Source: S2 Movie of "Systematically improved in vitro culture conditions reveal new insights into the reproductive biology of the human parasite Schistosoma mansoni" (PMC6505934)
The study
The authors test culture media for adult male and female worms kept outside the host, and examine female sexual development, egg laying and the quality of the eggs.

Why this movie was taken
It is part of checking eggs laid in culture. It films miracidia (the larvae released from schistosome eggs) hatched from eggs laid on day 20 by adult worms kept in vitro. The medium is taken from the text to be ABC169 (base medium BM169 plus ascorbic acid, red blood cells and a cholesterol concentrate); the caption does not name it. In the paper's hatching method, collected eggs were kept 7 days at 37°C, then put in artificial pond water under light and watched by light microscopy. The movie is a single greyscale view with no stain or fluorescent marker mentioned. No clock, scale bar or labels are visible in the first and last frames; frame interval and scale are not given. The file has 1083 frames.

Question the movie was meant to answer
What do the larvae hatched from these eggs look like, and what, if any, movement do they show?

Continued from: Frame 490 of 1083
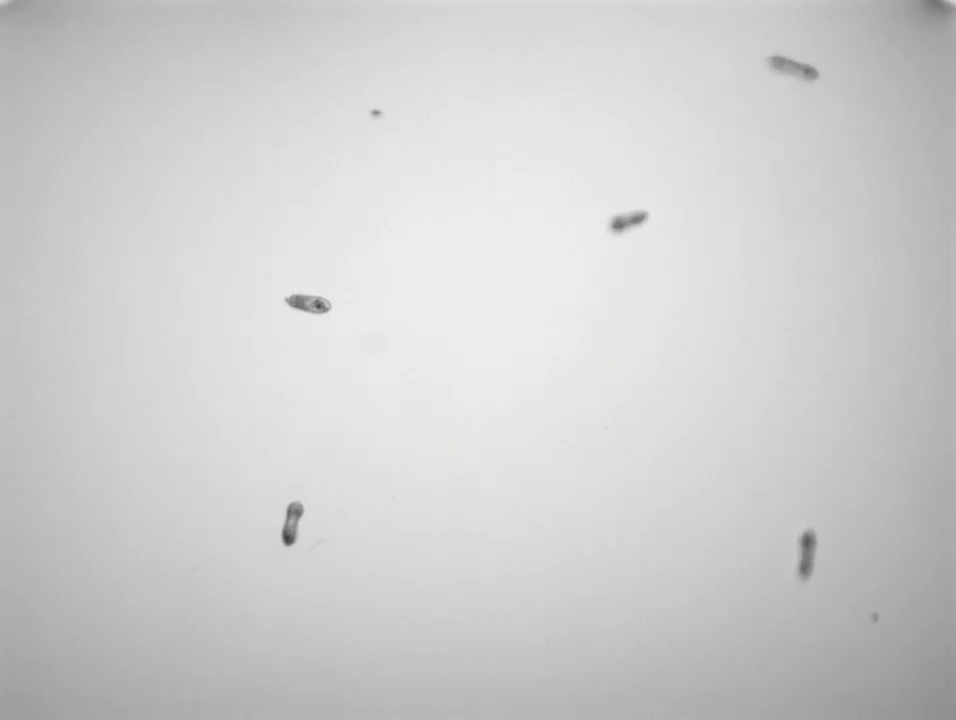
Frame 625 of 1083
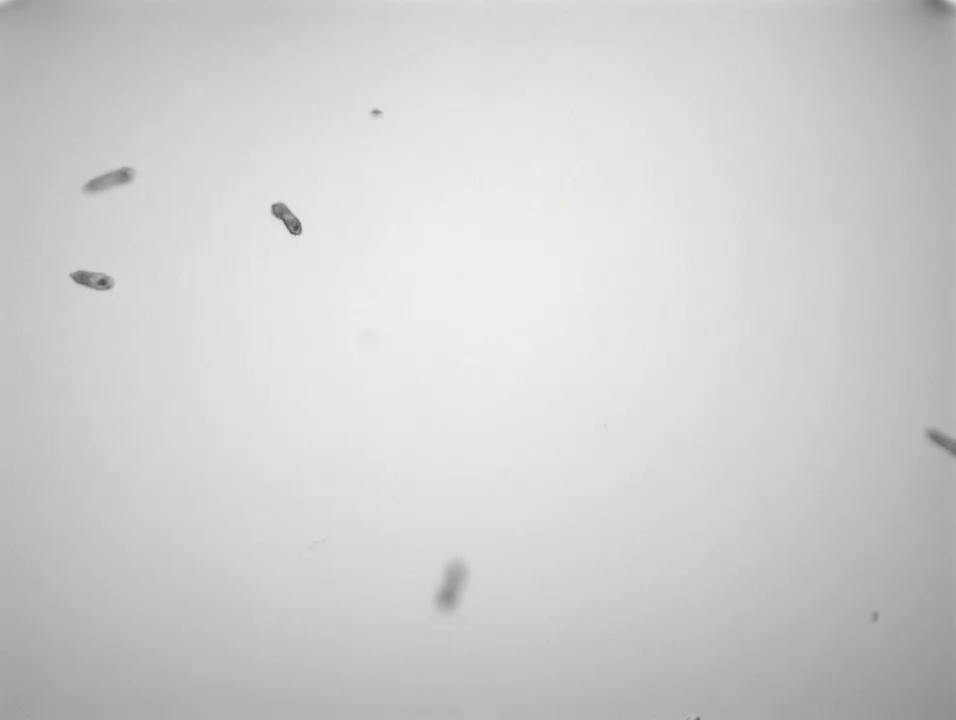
The miracidia probably swim along helical paths, spinning as cilia drive them forward. The waisted larva advances about seven body lengths while its axis swings to either side of its overall course about every 90 frames. It also looks shorter and darker late on, at unchanged width, as if pitching in depth. Regular swings in both directions fit a helix better than a series of separate turns, although active bending could add to them.

The papilla-led larva supplies the best rotation evidence so far. Its rear dark patch turns into a band and back twice, about every 75 frames, while its outline and heading stay steady, as expected of uneven tissue on a spinning body. It covers nearly five lengths, whereas the upper larva crosses most of the field, about fourteen, with its own changes in tilt. Weaker ciliary output therefore probably reduces the slow larva's pace without disrupting its course.

The waisted larva crosses behind it without an obvious response. Continued entries and exits show swimming remains widespread.

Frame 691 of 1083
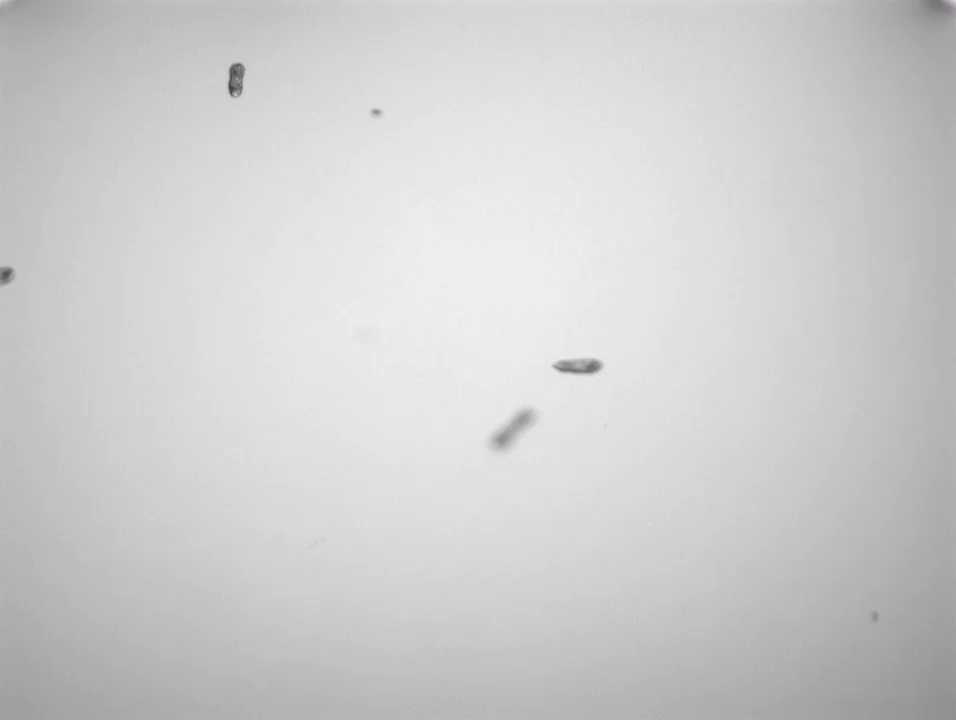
The miracidia keep advancing as they weave and spin, and the helical reading gains support. The larva entering from the right swims nearly eight body lengths, becoming sharp; its axis tilts and levels twice while its path climbs and flattens in step, as expected of a spinning swimmer.

The waisted larva covers about three and a half lengths as its axis swings through upright. It lengthens and then shortens without clearly widening, which favours pitching in depth over contraction. A small tip, probably the apical papilla, appears at its leading end, so the papilla is not unique to the slow larva.

That slow larva travels only about two lengths before reaching the left edge, its rear patch again becoming a band, so it still rotates despite weak propulsion.

The defocused larva curves about 30° one way over three lengths, mainly late on. This could be active steering or part of a slower helix. It nears the right-hand larva at a different depth, so its turn is not evidence of a response.

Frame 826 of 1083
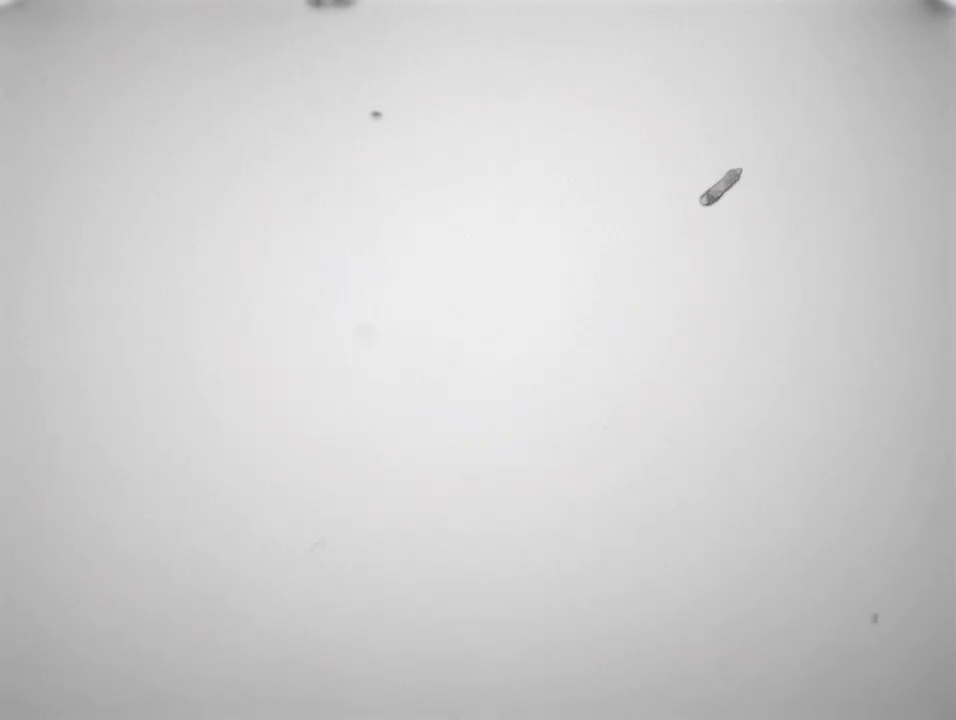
The miracidia keep swimming on weaving courses, and the defocused larva now favours the slower-helix explanation for its earlier curve. Its heading steepens by about 30°, then swings back almost to its starting direction over roughly six body lengths, with the body axis following. It looks shortest as it swings back, then longer as it comes into focus, so it probably pitches through depth while cilia keep driving it. Two opposite active turns remain possible. In focus it has a tapered leading tip, probably the apical papilla, and a nearly cylindrical body, so blur probably exaggerated its dumbbell outline.

The pointed larva is faster, covering about twelve lengths before leaving at the left as its axis tilts and levels about every 36 frames. The defocused larva takes about 120 frames per swing, yet both travel some four to six lengths in one cycle. Spin and thrust therefore seem to slow together, as expected if the same cilia drive both. The waisted larva also swings obliquely and back before leaving above.

Two larvae cut across the upper left corner. The more visible one weaves, its body taking up the same S-shape twice about 36 frames apart, and leaves above. A larva then skims the upper edge; whether it is the same one is unclear. None is seen stopping.

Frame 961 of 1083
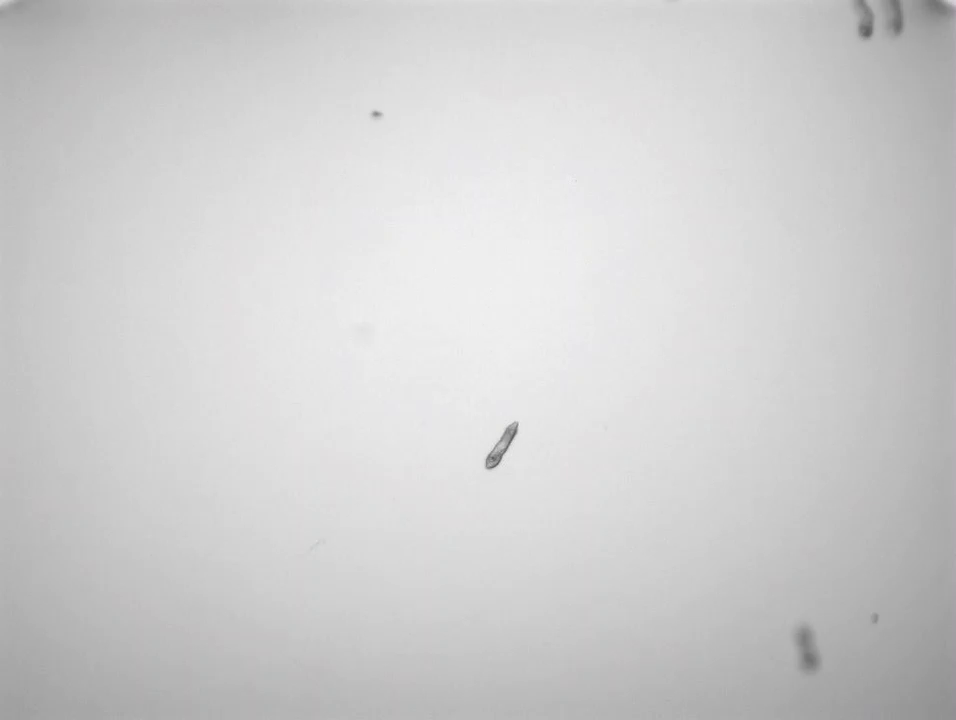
The miracidia still swim steadily on weaving paths. The pointed larva that was skimming the upper edge veers away and crosses about eleven body lengths, pointed end first, while its heading steepens, flattens and steepens again at almost constant speed, as a helical swimmer's would. It bows twice on the way, so muscular flexing may add to the swing.

The larva entering from below also leads with a tapered tip, covering about five and a half lengths as its path steepens and then levels. The older larva moves about half as fast, turns nearly upright, blurs and leaves above. Another, defocused near the lower edge, advances just under two lengths while the tapered one makes nearly five, so differences in propulsion recur in newcomers; travel in depth may hide some of its speed.

Two larvae have just entered side by side from above, roughly parallel, but one view cannot show coordination. One could be the departed larva returning.

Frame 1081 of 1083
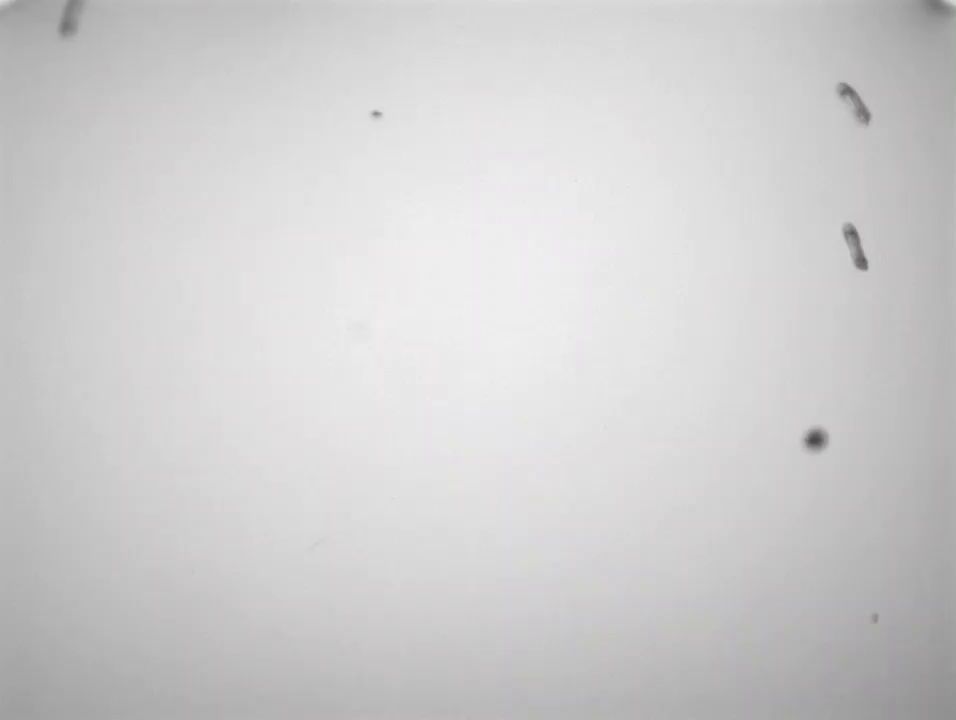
The miracidia are still swimming actively as the movie ends, and the pair that entered together part company. The leading one is already swinging aside before the tail of its bowed body meets the other's front, so contact did not start its turn; the parallel headings were transient. Possible contact leaves both moving, though a brief touch could have influenced their later courses. The one remaining in view swings its axis through upright over about four body lengths, which fits a helical path with some muscular bending.

The mid-view larva covers nearly nine lengths before leaving above, tilting and righting repeatedly at almost constant pace. One entering at the left is similarly fast, while others cover roughly half that, so ciliary output probably differs, unless travel in depth hides some of their speed.

The defocused larva advances over four lengths, then foreshortens from a dumbbell through a drop to a dark disc, broad end leading, as its visible travel slows. It darkens and widens only slightly while losing much of its length, so it has probably pitched end-on, though contraction could contribute.

Day-20 eggs therefore yielded motile larvae; hatching rate and snail infectivity remain untested here.

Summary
Miracidia swim without feeding, on stored glycogen, to find a snail; in other work, cilia on epidermal plates propel them (PMC3040701) and muscle lies beneath. This movie fits that division of labour, although cilia and muscle are not resolved. Four shell-free larvae are present at frame 1, and by frame 136 they swim in different directions at different speeds, which drift cannot explain. The club-shaped larva loops and foreshortens, stays a compact, turning body from about frame 151 to 283, probably end-on and held at the floor or surface of the water, then swims fast again by frame 343. It bends to one side and back without losing thrust (frames 343–379), then runs straight (frames 379–421). The papilla-led larva keeps a slow, steady course while its internal pattern repeats about every 75 frames, so it probably spins on its long axis. Several larvae swing regularly to either side from the early frames onward: fast ones about every 36 frames, slower ones about every 90–120. Helical paths explain most of these turns better than separate steering decisions. Larvae enter and leave throughout. At frame 1081 four are in view, one a defocused disc, probably pitched end-on. Frame intervals are unknown, so speeds are only relative.

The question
Larvae hatched from day-20 eggs are elongated and cylindrical to club-shaped, often with a tapered end and uneven internal tissue (frames 1, 358 and 445). They swim forward, weave, flex and probably rotate; frames 1–136 establish swimming, 343–379 show bending during travel, and 95–655 best support rotation. The movie answers the question clearly for general form and active movement, but only partly for fine anatomy and mechanism, because cilia, glands and flame cells are not resolved and depth is not measured. It does not show hatching itself, and it cannot give hatching rate, lifespan, snail infectivity or a comparison with larvae from host-derived eggs.

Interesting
First, the papilla-led larva stays slow from about frame 61 to 691 yet holds its course and spins regularly, advancing about two and a half body lengths per pattern cycle. Its ciliary output may be weak, through low energy reserves, incomplete development or altered signalling; activating p38 MAPK slows miracidia in other work (PMC3040701). I am confident it is slow in projection, but only moderately confident of the cause. Three-dimensional tracking, high-speed ciliary imaging and glycogen measurement could test this.

Second, club-shaped and waisted larvae recover the same outlines whenever they lie flat (frames 1–437 and 463–755), and one wavy larva repeats its bends about every 36 frames, in step with its swings (frames 285–405). These could be lasting shapes carried round by spin, sustained contraction, or a developmental defect of cultured eggs. My confidence in any one is low. Reversible muscle relaxation, actin staining and shape counts against larvae from host-liver eggs would separate them.

Third, slower larvae generally also swing more slowly, many covering roughly three to six body lengths per cycle. Helical swimming is usual in ciliated larvae (PMC7017327), and models of ciliated swimmers find weak propulsion with slow spin (PMC8187229), so one ciliary motor probably sets both. I am fairly confident of the helix, but not of its function; it may let larvae sample water in several directions. They show no obvious response when passing one another. Three-dimensional tracking with and without snail-conditioned water would test this.

